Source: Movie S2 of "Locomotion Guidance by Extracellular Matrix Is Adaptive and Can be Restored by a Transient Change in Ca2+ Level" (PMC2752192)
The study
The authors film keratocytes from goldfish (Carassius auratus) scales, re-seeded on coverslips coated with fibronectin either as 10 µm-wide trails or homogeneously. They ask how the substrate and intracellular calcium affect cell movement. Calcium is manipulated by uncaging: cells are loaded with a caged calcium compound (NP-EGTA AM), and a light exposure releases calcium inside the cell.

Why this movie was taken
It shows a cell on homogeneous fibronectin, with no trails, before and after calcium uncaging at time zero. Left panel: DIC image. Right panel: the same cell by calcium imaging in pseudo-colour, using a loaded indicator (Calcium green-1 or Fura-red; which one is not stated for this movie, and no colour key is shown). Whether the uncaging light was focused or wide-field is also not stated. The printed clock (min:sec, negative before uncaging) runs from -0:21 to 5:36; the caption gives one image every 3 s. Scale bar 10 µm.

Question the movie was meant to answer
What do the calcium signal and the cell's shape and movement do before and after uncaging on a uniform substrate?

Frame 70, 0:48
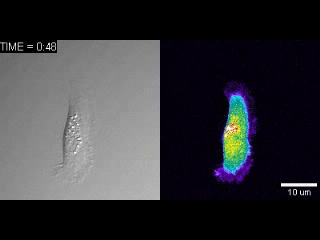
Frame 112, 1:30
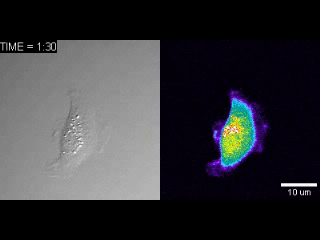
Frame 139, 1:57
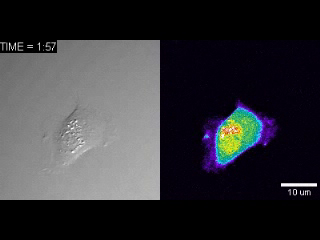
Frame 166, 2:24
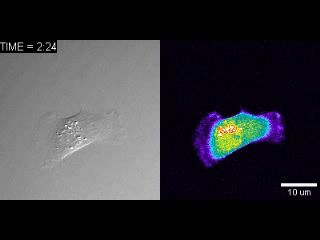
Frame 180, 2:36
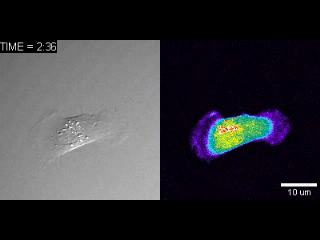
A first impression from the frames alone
The former rear becomes a stable lamellipodium well after both calcium peaks have decayed. In the frames, the body signal is near its starting level by about 0:27. The rear corner protrudes from about 0:40-0:48 and the mid-rear from about 1:00. By 1:57 these protrusions form one sheet opposing the old front, and by 2:36 they have drawn the cell out to about 28 µm with no net travel. In keratocytes generally, rear actomyosin suppresses protrusion, and motile and non-motile states can each be self-sustaining. The inference is that a calcium pulse lasting seconds tips the cell into a bipolar state that no longer needs calcium. Bipolarity on a uniform substrate, without a trail to impose an axis, is the striking part.

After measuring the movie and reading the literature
Calcium-pulsed fish cell briefly grows two fronts
In one crawling fish skin cell, about half a minute after a brief calcium release, the former rear pushed out a second front about as fast as the old one, and the two then merged into one front that moved off at a right angle.

This rests on one cell. There is no matched light-only cell, no repeat on uniform fibronectin, and no actin, myosin, adhesion or calibrated calcium image of it, so cause and mechanism are untested.

A goldfish keratocyte crawls to the right until caged calcium is released at 0:00. The dye signal in the body peaks at 0 s and again at 12 s. By 27 s it is slightly below its immediate pre-flash level (0.72 against 0.75, arbitrary scale), though above the level at the start of the movie (0.67). The advance stops, the front ruffles and draws back, and area falls from 284 to about 207 µm2.

The former rear then protrudes. The lower corner moves out from about 0:39 but withdraws again after 1:39. The mid-rear is quiet until 0:57 and then extends 8.3 µm by 2:33, while the old front extends 9.5 µm from 0:39. Both move at about 5 µm/min and the centroid hardly shifts along this axis. DIC shows both sheets independently of the colour display. The observation is confirmed.

Two qualifications matter. The cell is not stretched beyond its ordinary length: it was 28-31 µm long across its path, compacted to 23 µm, and lengthened again at right angles. And the two-front state does not last: the lobes meet at about 3:54-3:57 and merge into one front moving perpendicular to the first direction. Times after 2:36 are uncertain, because one step holds about 35-40 s worth of ordinary change.

The best-supported reading is temporary loss and rebuilding of polarity, consistent with the paper's sequence of F-actin uncoupling, detachment and re-adhesion. Dissolution of a rear myosin bundle is inference. That calcium is no longer needed is only partly supported: the display is uncalibrated, and the rear sheet was brighter than the front for several frames around 1:33-1:42. A self-sustaining bipolar state is not supported.

The one mock cell (S3) keeps a single front. The one uncaged cell in S4, on a trail, shows no clear rear sheet, and S1 is too coarse. Repetition is therefore 0 of 3 and untestable.

The paper reports the stop and the new direction and prints this cell in Fig. 1F, but its panels jump from 1:30 to 4:12 and the text I read does not mention a second front. Symmetric or competing fronts are modelled or seen elsewhere. What is left is the two-front route to a 90-degree turn: a modest lead.

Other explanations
1. Calcium still slightly or locally raised. For: uncalibrated display that looks like intensity (thin lamella dark, thick body bright); core stays above the earliest baseline; rear-sheet mean exceeded the front at 1:33-1:42 (0.165-0.174 against 0.151-0.161) and very slightly at 0:48-0:54; bright spots in the rear protrusions. Against: core is below the immediate pre-flash level, and rear was at or below front in most frames from 0:57 to 1:30 and from 1:45 on; local thickness or ruffles could explain the spots. About 20%.
2. Light effect or chance turning unrelated to calcium. For: one cell. Against: S3 mock cell, pooled tracks in Fig. 1H-I. About 15%.
3. Ordinary respreading after partial detachment. For: area 284 to about 207 and back to 266-287 µm2; detachment and re-adhesion in S4 and text. Overlaps the main explanation and cannot be separated without adhesion imaging of this cell.
4. Display, focus or splice artefact. Against: DIC shows the sheets, and rear onset (0:39-1:57) has no discontinuity; the 2:36-2:39 jump affects only later times. Under 5%.

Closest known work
Nearest: PMC2752192 (source, opened): same cell, reports halt and new direction. Left as new: the two-front stage between them, in 1 cell.
PMC5206284 (opened, matching passages): model with connected back-to-back lamellipodia, symmetric stationary and polarised moving states, citing keratocyte fragments. Same idea; no calcium trigger, and its symmetric state is stable while this one resolves.
PMC2645504 (opened, matching passages): model in which keratocyte-like movement breaks into two parts moving apart. Similar geometry; the parts split, no calcium.
PMC10150694 (opened, matching passages): neutrophil-like cells split into competing fronts until one retracts. Same competition; obstacle trigger, and one front loses rather than merging.
PMC3086868, PMC5039689, PMC10449835, PMC12582641 (opened, matching passages): keratocyte front/rear mechanics, polarisation, mode switching and turning; no calcium-triggered two-front stage in those passages.
PMC8595366 (abstract opening only): neutrophil-like rear kept refractory by myosin II.
Doyle and Lee 2005, on calcium-dependent keratocyte adhesiveness, is cited in PMC12582641 but was not opened.

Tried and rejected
Rejected: display-only rear sheet (DIC shows it); unusual stretching; lasting bipolar state (merges by about 3:57). Corrected from my first draft: the rear-sheet dye signal is not always at or below the front; it was higher for several frames around 1:33-1:42. Failed: automatic S3 tracking locked on the panel border; phase correlation across 2:36-2:39 could not separate stage shift from cell motion. Ten searches found no open paper on a calcium-triggered two-front keratocyte; they cover titles and abstracts only.

